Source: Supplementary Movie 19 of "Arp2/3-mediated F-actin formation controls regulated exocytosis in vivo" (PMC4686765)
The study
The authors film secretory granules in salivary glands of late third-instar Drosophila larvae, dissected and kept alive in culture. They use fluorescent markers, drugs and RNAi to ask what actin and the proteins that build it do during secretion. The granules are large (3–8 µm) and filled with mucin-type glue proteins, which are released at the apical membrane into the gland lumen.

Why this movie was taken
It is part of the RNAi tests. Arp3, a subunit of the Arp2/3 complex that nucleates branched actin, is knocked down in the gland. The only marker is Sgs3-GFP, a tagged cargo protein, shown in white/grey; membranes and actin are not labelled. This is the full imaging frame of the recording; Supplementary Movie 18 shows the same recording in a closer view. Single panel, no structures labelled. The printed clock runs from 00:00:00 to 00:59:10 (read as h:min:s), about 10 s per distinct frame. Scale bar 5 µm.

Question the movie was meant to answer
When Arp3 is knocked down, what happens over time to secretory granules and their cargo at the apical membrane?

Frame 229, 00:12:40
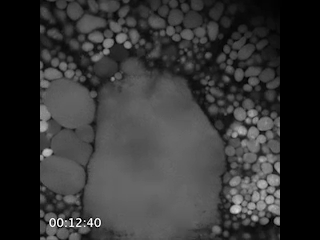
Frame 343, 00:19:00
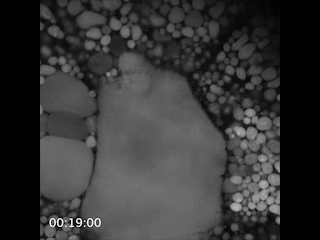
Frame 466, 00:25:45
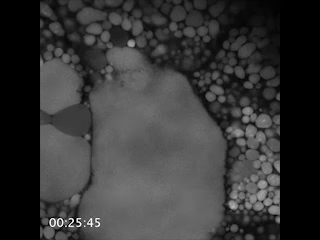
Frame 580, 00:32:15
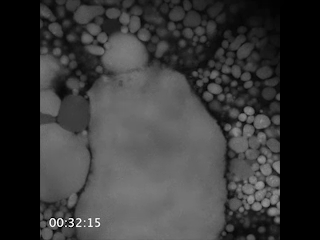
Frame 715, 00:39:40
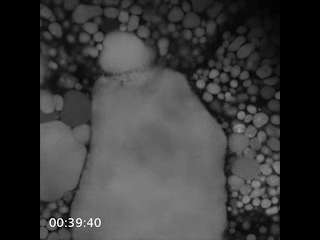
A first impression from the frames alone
Sudden regain of cargo precedes ragged infolding by about three to four minutes. Seen: this compartment sits below lumen brightness, jumps to at least lumen level between about 00:21:20 and 00:22:25, draws back from the apical border with a scalloped edge by about 00:25:20, and is invaded by a ragged dark fold after 00:26:50. It stayed smooth while it was dim. Known: in this gland, fusion with the apical surface triggers Rho1-dependent actomyosin on the granule membrane. Inference: reopening to the lumen, or fusing with a compartment already open, may have restarted the recruitment programme, so a stalled compartment can get a second attempt at contraction. The order is suggestive, but this is one case. The farther giant also gained cargo, by 00:15:05 and after 00:55:25, without crumpling, so cargo gain alone is not sufficient.

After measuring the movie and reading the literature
Stalled secretion sac refills, then buckles inward
In a fly salivary gland lacking Arp3, one stalled secretion sac regained fluorescent cargo and about a minute later its inner edge drew back and then turned ragged, but only 1 of 5 measured refills was followed by this, and the cause was not tested.

What cannot be tested comes first. This movie has only cargo fluorescence in one plane: no actin, myosin, membrane or dextran. A restarted contraction therefore cannot be shown. The one available test, whether refill predicts infolding, gave 1 of 5 measured gains in three stalled compartments, one of the four negatives having only about 2.7 min of follow-up.

The single event is real. With Arp3 depleted, glue granules fuse but stall and swell. One giant dimmed to 81 grey levels by 20 min, crept to 87, stepped up at about 21.6 min and reached 108 by 23.6 min, while the lower giant, wedge neighbour and lumen stayed level. Registration excludes drift at the step. The section brightened nearly together and its area recovered slightly. The apical edge began to retreat at about 22.8 min, just over a minute later and before the plateau. It was straight during the retreat and ragged only after 25.3 min. The reported three-to-four-minute delay fits the ragged stage only.

The cargo source is open. The final level exceeds the adjacent lumen but lies within the lumen's overall range, so inflow from lumen or fusion with a brighter compartment out of plane would both serve. Two lobes elsewhere in this gland lose their cleft and round up as one, a single 2D case against the paper's statement that compound exocytosis was absent.

The cause of the retreat is also open. In favour of restarted contraction are the lag, like the published 57 s from pore to actin, and patchy actin in the Arp3 Lifeact movie. Against it, four gains lacked infolding, and the lumen shows no cargo pulse. The Arp2 giant's edge moved inward before its gain and not after, and a WASp giant forms a cleft while dimming. Under latrunculin, merging giants become notched with actin assembly blocked, though mainly on granule-facing sides. Passive reshaping with later loss from focus is my preferred account, about 55%; focus cannot explain the start of the retreat, when sharpness was nearly stable.

The source paper shows 375 s of enlargement and 90 s size curves; Supplementary Fig. 8 was not viewed. The nearest opened paper, PMC10501449, reports unstable pores and more kiss-and-run after Arp3 loss. What is left as new is one late refill followed by reshaping: a lead for actin-plus-dextran imaging, no more.

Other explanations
1. Refill restarted an actin/myosin programme (first reader), about 12-15%. For: order and roughly 1 min lag, close to the wild-type dextran-to-actin delay of 57+/-18 s; patchy actin forms on compartments in Arp3 RNAi, including a U that opens to a V. Against: 4 of 5 gains had no infolding (one with short follow-up); no cargo pulse in the lumen (near lumen rises steadily); no actin, myosin or pore marker. In the Arp2 giant the edge moved inward BEFORE the gain (105.7 at 21.7 min to 102.9 at 23.3) and did not retreat after it.
2. Reopening to lumen with active but non-restarted contraction, or another active force, about 10%. 108 lies within the overall lumen range (5-95%: 84-109) but exceeds the adjacent lumen (95-98), and the lobe next to the lumen did not brighten first.
3. Out-of-plane movement explains nearly everything, about 10%. May explain the late disappearance, but not the step or the start of retreat.
4. Refill and retreat coincide by chance, about 10-15%. One case cannot exclude it.

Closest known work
Nearest opened: PMC10501449 (passages read). Same gland; Arp2/3 loss (CK666 or Arp3 RNAi) gives pores that fail to expand or stabilise, more kiss-and-run (50% and 42% versus 23%), and at higher CK666 dose stalled actin-coated vesicles; actomyosin follows pore expansion. Left as new: one stalled giant that regains cargo late and is then reshaped; not in the passages read, though the paper was not read whole.
PMC4686765 (source, opened): same recording; enlargement, failed secretion, patchy actin; compound fusion reported only under latrunculin/cytochalasin. No refill or late infolding found.
PMC10038153 (Swip-1) and PMC4359923 (actin coats on lamellar bodies): abstract openings only, not opened; related machinery, different events.
The Rho/actin feedback paper on large vesicles was searched by title and not returned; repeated actin cycles on stalled vesicles remain an unchecked lead.

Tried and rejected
Bleaching, gain, drift or splice as cause of the step: rejected. Focal entry point: no clear travelling front. Automatic step search: finds the event as the largest relative gain in the main movie (frame 395, +28%) and the lower-giant gains (frames 191, 1019), but many hits elsewhere are lumen or small regions, so its totals are not event rates. It did not list the 9-12 min upper gain, so it misses slow gains. Frame-1019 gain: lower giant stayed smooth on its lumen side, though an existing cleft sharpened. Arp2 giant: slight apical scalloping by eye at 26-32 min, but roughness was 1.33 before the gain, 1.71 at 25 min, 0.9 at 29 min and 1.6 at 33 min, with no retreat: not a repeat. An earlier Arp2 rise (80 to 160 at 4-14 min) was not counted because a fixed region was used while the compartment grew into it. WASp: a cleft appears late in a giant while brightness falls, so clefts occur without a refill. First area script failed.

